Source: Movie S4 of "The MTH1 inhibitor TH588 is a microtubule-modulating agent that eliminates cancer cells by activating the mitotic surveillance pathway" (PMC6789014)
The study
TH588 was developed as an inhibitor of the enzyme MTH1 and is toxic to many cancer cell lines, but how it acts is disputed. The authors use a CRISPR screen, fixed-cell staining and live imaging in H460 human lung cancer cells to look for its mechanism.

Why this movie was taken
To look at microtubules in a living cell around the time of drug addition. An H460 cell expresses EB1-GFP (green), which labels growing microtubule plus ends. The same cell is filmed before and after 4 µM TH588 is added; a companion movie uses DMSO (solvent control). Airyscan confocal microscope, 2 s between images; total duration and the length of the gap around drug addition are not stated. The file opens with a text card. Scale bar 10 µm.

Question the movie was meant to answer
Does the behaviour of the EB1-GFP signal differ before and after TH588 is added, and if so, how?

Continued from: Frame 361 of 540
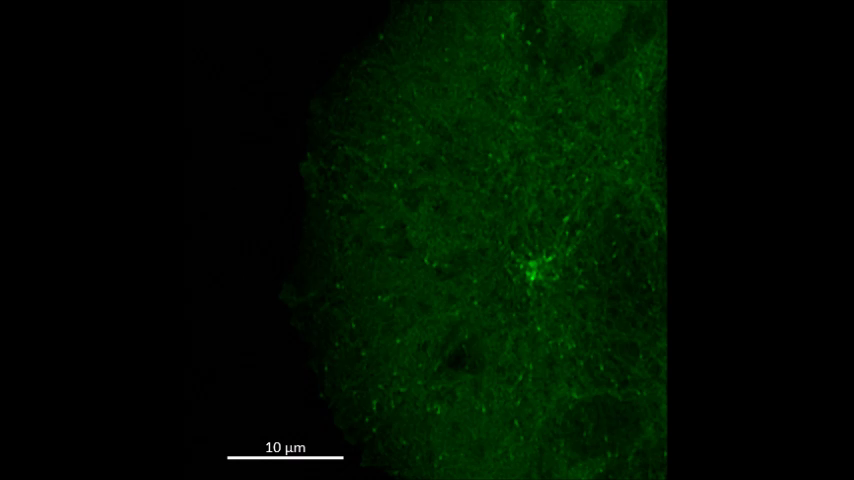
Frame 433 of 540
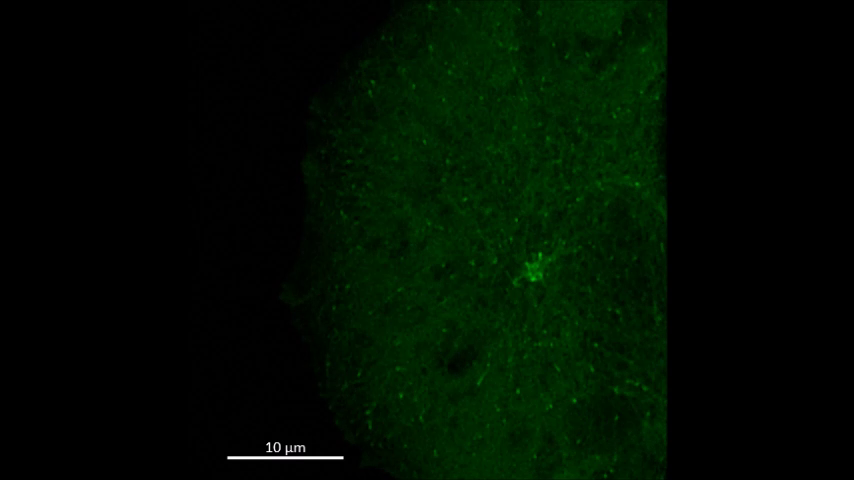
The plus ends stay in a weakened growth state throughout this interval, so the loss of long EB1-GFP comets is sustained under TH588. Dots and stubs of about 0.5 µm predominate at every moment, with only occasional longer streaks. The cytoplasm is brightest at the cell's return and then dims gradually by about 15%, probably by bleaching, which could hide weak ends but should not shorten the comets that remain.

The dots still move, but slowly: those that can be followed advance at about 0.16 µm/s, roughly a third of the untreated speed, and about three quarters of them still move away from the centrosome. Ends are therefore growing outward under a brake, not frozen. Slowed growth accounts for the short comets, since less new lattice is added before EB1 sites mature; at 0.5 µm they are near the optical limit, so true shortening may be greater. EB1-GFP persists at the centrosome, and its short projections keep rearranging, consistent with continued nucleation but poor elongation. A faint strand running from it lasts through much of the interval, probably bundled microtubules, then weakens.

This resembles the partial suppression of assembly that low doses of tubulin-binding drugs cause in other cells. The outer cell margin barely moves, so general collapse is an unlikely cause.

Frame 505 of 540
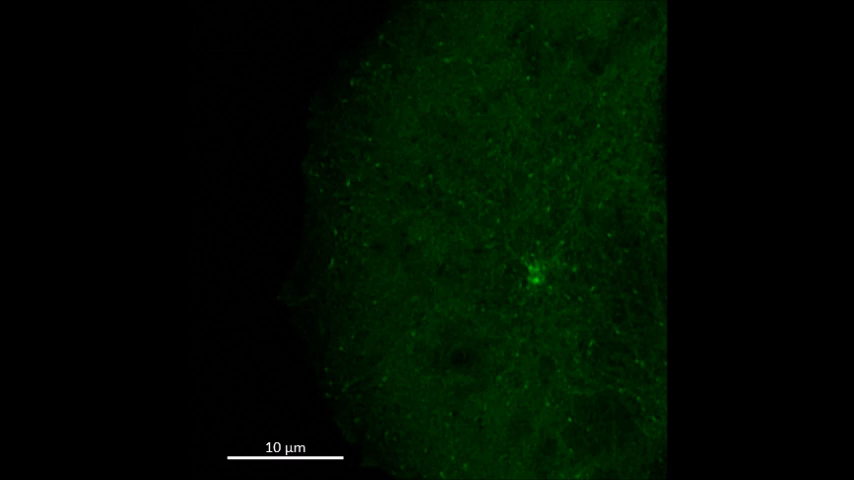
The microtubules remain held in the weakened growth state, neither recovering nor losing EB1-GFP from their ends completely. Dots and stubs of about 0.5 µm still dominate out to the margin, advancing at only about 0.15 µm/s, and the long comets of the baseline do not return. Such a plateau suggests that TH588's effect was largely established before filming resumed, as expected of a fast, partial brake on tubulin addition rather than damage that builds up.

The centrosome keeps rearranging its short projections. For about the first two thirds of the interval a strand with rows of dots extends a few micrometres from it, away from the outer margin, then becomes indistinct. It follows much the same course as the strand seen earlier, so a bundle probably persists there with some ends elongating along it. Faint fibres around it suggest that part of the array persists, perhaps through weak EB1 lattice binding.

Dots and cytoplasm dim slightly together, which fits bleaching, so I would not read the fainter dots as a deepening drug effect. The cell edge stays essentially in place.

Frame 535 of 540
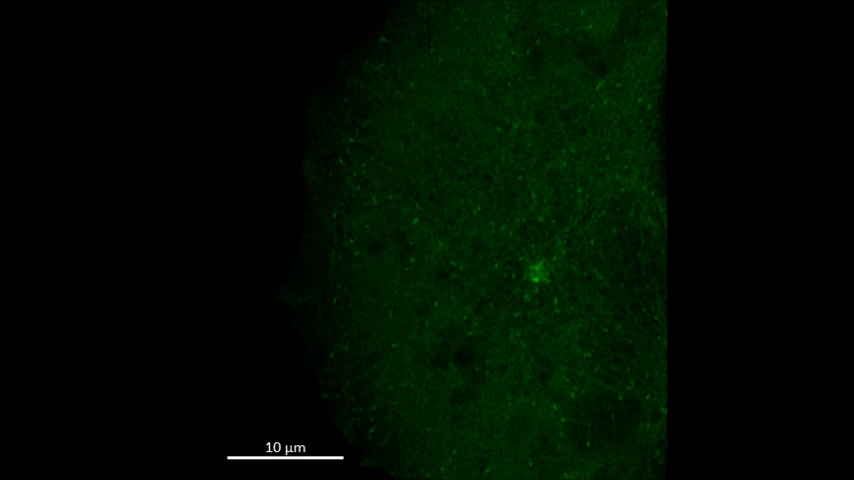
The microtubules stay in the same weakened growth state to the end of the filmed exposure, with no recovery and no further collapse. EB1-GFP remains mostly in dots and stubs of about 0.5 µm out to the margin, still creeping forward at about 0.14 µm/s, so some ends still grow. The centrosome keeps its place while its short projections rearrange and dots briefly line up outside it, consistent with continued nucleation but poor elongation.

For this cell, then, EB1-GFP does behave differently after TH588: by about five minutes comets are shorter and weaker and advance at roughly a third of their former speed, and they stay that way for the minute filmed. In the DMSO companion cell, filmed the same way, comets keep their length and speed, so the gap, handling and bleaching are unlikely causes. Reduced tubulin addition is the likeliest one and fits poorly with slow damage through MTH1. In other work TH588 inhibits purified tubulin assembly, occupies the colchicine site and slows EB1-GFP comets in U2OS cells (PMC8657032). This movie itself does not report binding, and an additional effect on the loss of EB1-binding sites is not excluded.

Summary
In this H460 cell, microtubules grow by adding GTP-tubulin at their plus ends, and EB1-GFP marks the freshly added lattice, so comet length reflects growth speed and how long that lattice keeps its EB1-binding state. Before drug (frames 91–270), well over a hundred ends carried comets, mostly about 0.8–1.2 µm long, that advanced at about 0.5 µm/s, more than four in five of them away from a persistent focus, probably the centrosome. A slight thinning around frames 219–231 recovered, so the baseline fluctuated.

The cell was hidden behind a card reading "5 min after drug (TH588) administration" until frame 361. From then to the end, EB1-GFP formed mainly dots or stubs of about 0.5 µm that still crept outward, at about 0.16 µm/s, while cytoplasmic signal and the centrosomal focus remained. Each image is held for about six file frames, so each half holds 30 images, about a minute at the stated 2 s. The imaged area shifted by about 8 µm over the cell between the halves, leaving only its outer margin in view afterwards; that edge barely moved within either half.

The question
Yes: EB1-GFP behaves differently after TH588. Comets become shorter, about a third weaker against the cytoplasm, and roughly three times slower, with a smaller fall in the number detected (about 15–40%, depending on the threshold) and no recovery. The cytoplasm was no dimmer on return than before the break, and dots were as narrow as the earlier comets, so bleaching and defocus are poor explanations. In the DMSO companion cell, comet length and speed (about 0.25 µm/s) were the same before and after, although that cell grew more slowly at baseline.

Reduced tubulin addition is the likeliest explanation, and its early appearance favours a fairly direct effect on microtubules over slow damage through MTH1. Other work supports this: TH588 inhibits assembly of purified tubulin, occupies the colchicine site, and in U2OS cells reduces EB1-GFP comet speed, lifetime and distance travelled (PMC8657032). The movie answers the question clearly for this cell, but its onset is unseen, there is one cell per condition, and nothing in it reports what TH588 binds.

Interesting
1. The centrosome keeps EB1-GFP and rearranging short projections while growth is slow everywhere. Nucleation may continue while elongation fails, or EB1 may simply be anchored there. Fewer comets could be followed out from close to it after drug, but the numbers are small (8 against 25) and faint dots are harder to follow, so I am unsure of the cause. A γ-tubulin marker, and regrowth after cold washout with TH588, would test this.

2. Faint fibres persist among the dots, near the centrosome and farther out. Existing microtubules probably survive while growth is suppressed: in the companion GFP-tubulin cell, a dense network is still present about five minutes after 4 µM TH588. That is a different cell, so my confidence is moderate, and weak EB1 lattice binding is still a guess. Co-imaging EB1-GFP with labelled tubulin would test it.

3. Residual dots persist out to the margin at a nearly constant slow speed, suggesting partial suppression that had reached a plateau by filming. I am fairly sure of this over the one minute recorded, though bleaching hides weak ends. Continuous imaging through addition, a dose series and drug washout would show whether the block is graded and reversible.

